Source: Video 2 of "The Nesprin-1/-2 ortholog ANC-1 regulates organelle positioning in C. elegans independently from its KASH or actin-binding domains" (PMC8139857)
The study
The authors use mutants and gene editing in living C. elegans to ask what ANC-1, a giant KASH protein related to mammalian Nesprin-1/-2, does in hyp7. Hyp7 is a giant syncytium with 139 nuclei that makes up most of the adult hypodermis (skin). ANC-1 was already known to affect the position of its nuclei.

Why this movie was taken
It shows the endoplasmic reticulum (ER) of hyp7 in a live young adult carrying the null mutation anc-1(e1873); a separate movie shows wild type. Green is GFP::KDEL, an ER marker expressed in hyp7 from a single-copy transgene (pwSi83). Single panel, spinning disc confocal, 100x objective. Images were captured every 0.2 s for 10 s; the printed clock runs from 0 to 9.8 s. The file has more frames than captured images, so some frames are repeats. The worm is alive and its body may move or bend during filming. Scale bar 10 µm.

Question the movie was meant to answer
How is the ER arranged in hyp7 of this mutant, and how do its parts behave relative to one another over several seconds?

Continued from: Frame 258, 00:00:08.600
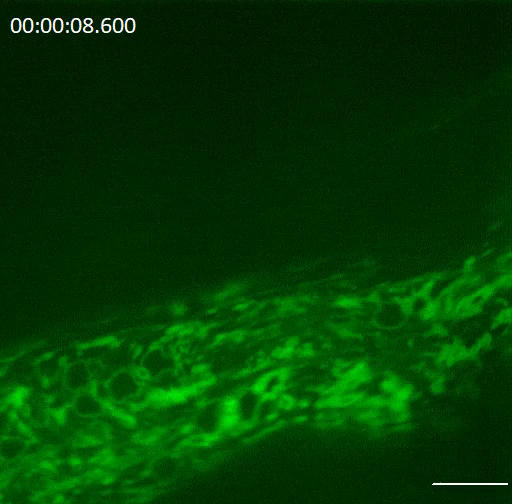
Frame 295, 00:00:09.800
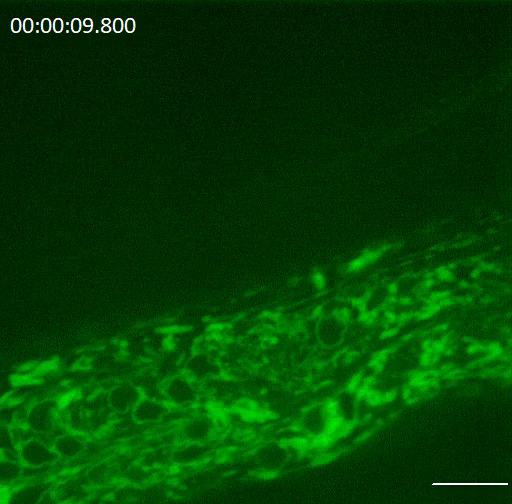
Hyp7's interior now converges on itself while the outer layers keep sliding past it. Over 1.2 s, ER at the upper outer edge advances about 18 µm and the lower flank's dense ER, with its flanking nuclei, about 13 µm. The round-rimmed nucleus just inside the upper edge, probably from the touching pair, retreats about 8 µm, mostly before 9.2 s, then nearly stops.

The nuclear cluster and the bright ER bar instead advance about 6–9 µm, so treating the interior as one lagging block was too simple. The gap between cluster and retreating nucleus shrinks by roughly 14 µm, and ER there changes from streaks into short, curled pieces, probably by buckling under compression, although focus may contribute.

Clustered nuclei keep similar spacing as more rims enter. Over the movie, ER and nuclei slide in groups past differently moving layers, fitting cytoplasm poorly anchored without ANC-1. Body rotation may exaggerate the slip, and comparison with wild type is needed to assign it to ANC-1 loss.

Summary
Hyp7 is one syncytium, so its ER and nuclei share a cytoplasm that must withstand body bending without internal cell borders. In this ANC-1 null, GFP::KDEL shows ER masses, strands and short pieces around unevenly spaced nuclei. Until about 1.4 s, bending carries ER and nuclei the same way, first with uneven strain, then almost as a unit. From about 1.8 to 3.4 s the contents separate: outer ER and the ER-free wedge, probably a neighbouring cell, keep moving while the touching nuclei and nearby ER reverse. From about 3.8 to 4.4 s the layers travel together again. The outer layers turn back by 4.6 s and soon reach about 30 µm/s, while one touching nucleus continues the old way until about 5.0 s. Slip is fastest near 5.2 s and again very large between 7.2 and 8.6 s, with lower-flank ER streaming past a stalled, then retreating interior. At 9.8 s nuclei crowd together. Muscle-driven bending probably supplies the force, and weak cytoplasmic anchorage probably allows the slip. Some spacing recovers, so elastic strain also contributes.

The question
The mutant's ER is uneven and often looks fragmented (0, 3.4 and 9.8 s), but a thin section cannot establish that pieces are disconnected. Its parts do not hold fixed positions over several seconds: they slide in groups, often with nearby nuclei, past other ER. The clearest evidence is the opposed movement between 1.8 and 2.4 s, the delayed reversal around 4.6 to 5.0 s, and the streaming between 7.2 and 8.6 s. The wild-type movie of the same marker shows a mesh that stays recognisable while the body bends and moves up to about 2 µm per 0.2 s. There, patches of ER usually depart from one smooth deformation by no more than about 0.2 µm per 0.2 s. In the mutant the typical departure is about 0.4 to 0.5 µm between 1.8 and 2.4 s, when it moves no faster than wild type does, and 0.5 to 1.8 µm after 4.8 s, often during faster bending. This fits an ER that is poorly anchored without ANC-1, and ANC-1 is reported to sit on ER as well as nuclear membranes (PMC8139855). One animal per genotype, body rotation and changing depth still limit the comparison.

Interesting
1. ER and nuclei often slide as local groups, but the grouping is not fixed: dense ER that travelled with the oval nucleus slides about 7 µm past it between 6.0 and 7.2 s. Some coupling, perhaps ER–envelope continuity or cytoskeleton, may survive without ANC-1. Moderately sure of the grouping, unsure of the cause. Two-colour tracking of ER, nuclei and a cuticle or body-wall reference, with microtubules or actin disrupted, would test it.

2. One rim in the touching pair looks scalloped at 1.0 s, yet both look round at 2.4 s. Its partner shows a clear notch at 7.2 s that rounds up by about 8.4 s. The envelope may fold and recover, or the optical section may have changed. Fairly sure of the shapes, low confidence in the cause. Fast volumetric imaging of a nuclear membrane or lamin marker, with lamin depletion, would distinguish these.

3. At 9.8 s, ER between the nuclear cluster and an approaching nucleus consists of short, curled pieces where streaks lay earlier. Compression may buckle or break it. Fairly sure of the appearance, unsure of the process. Photobleaching GFP::KDEL would test lumen continuity, and controlled bending would test reversibility.

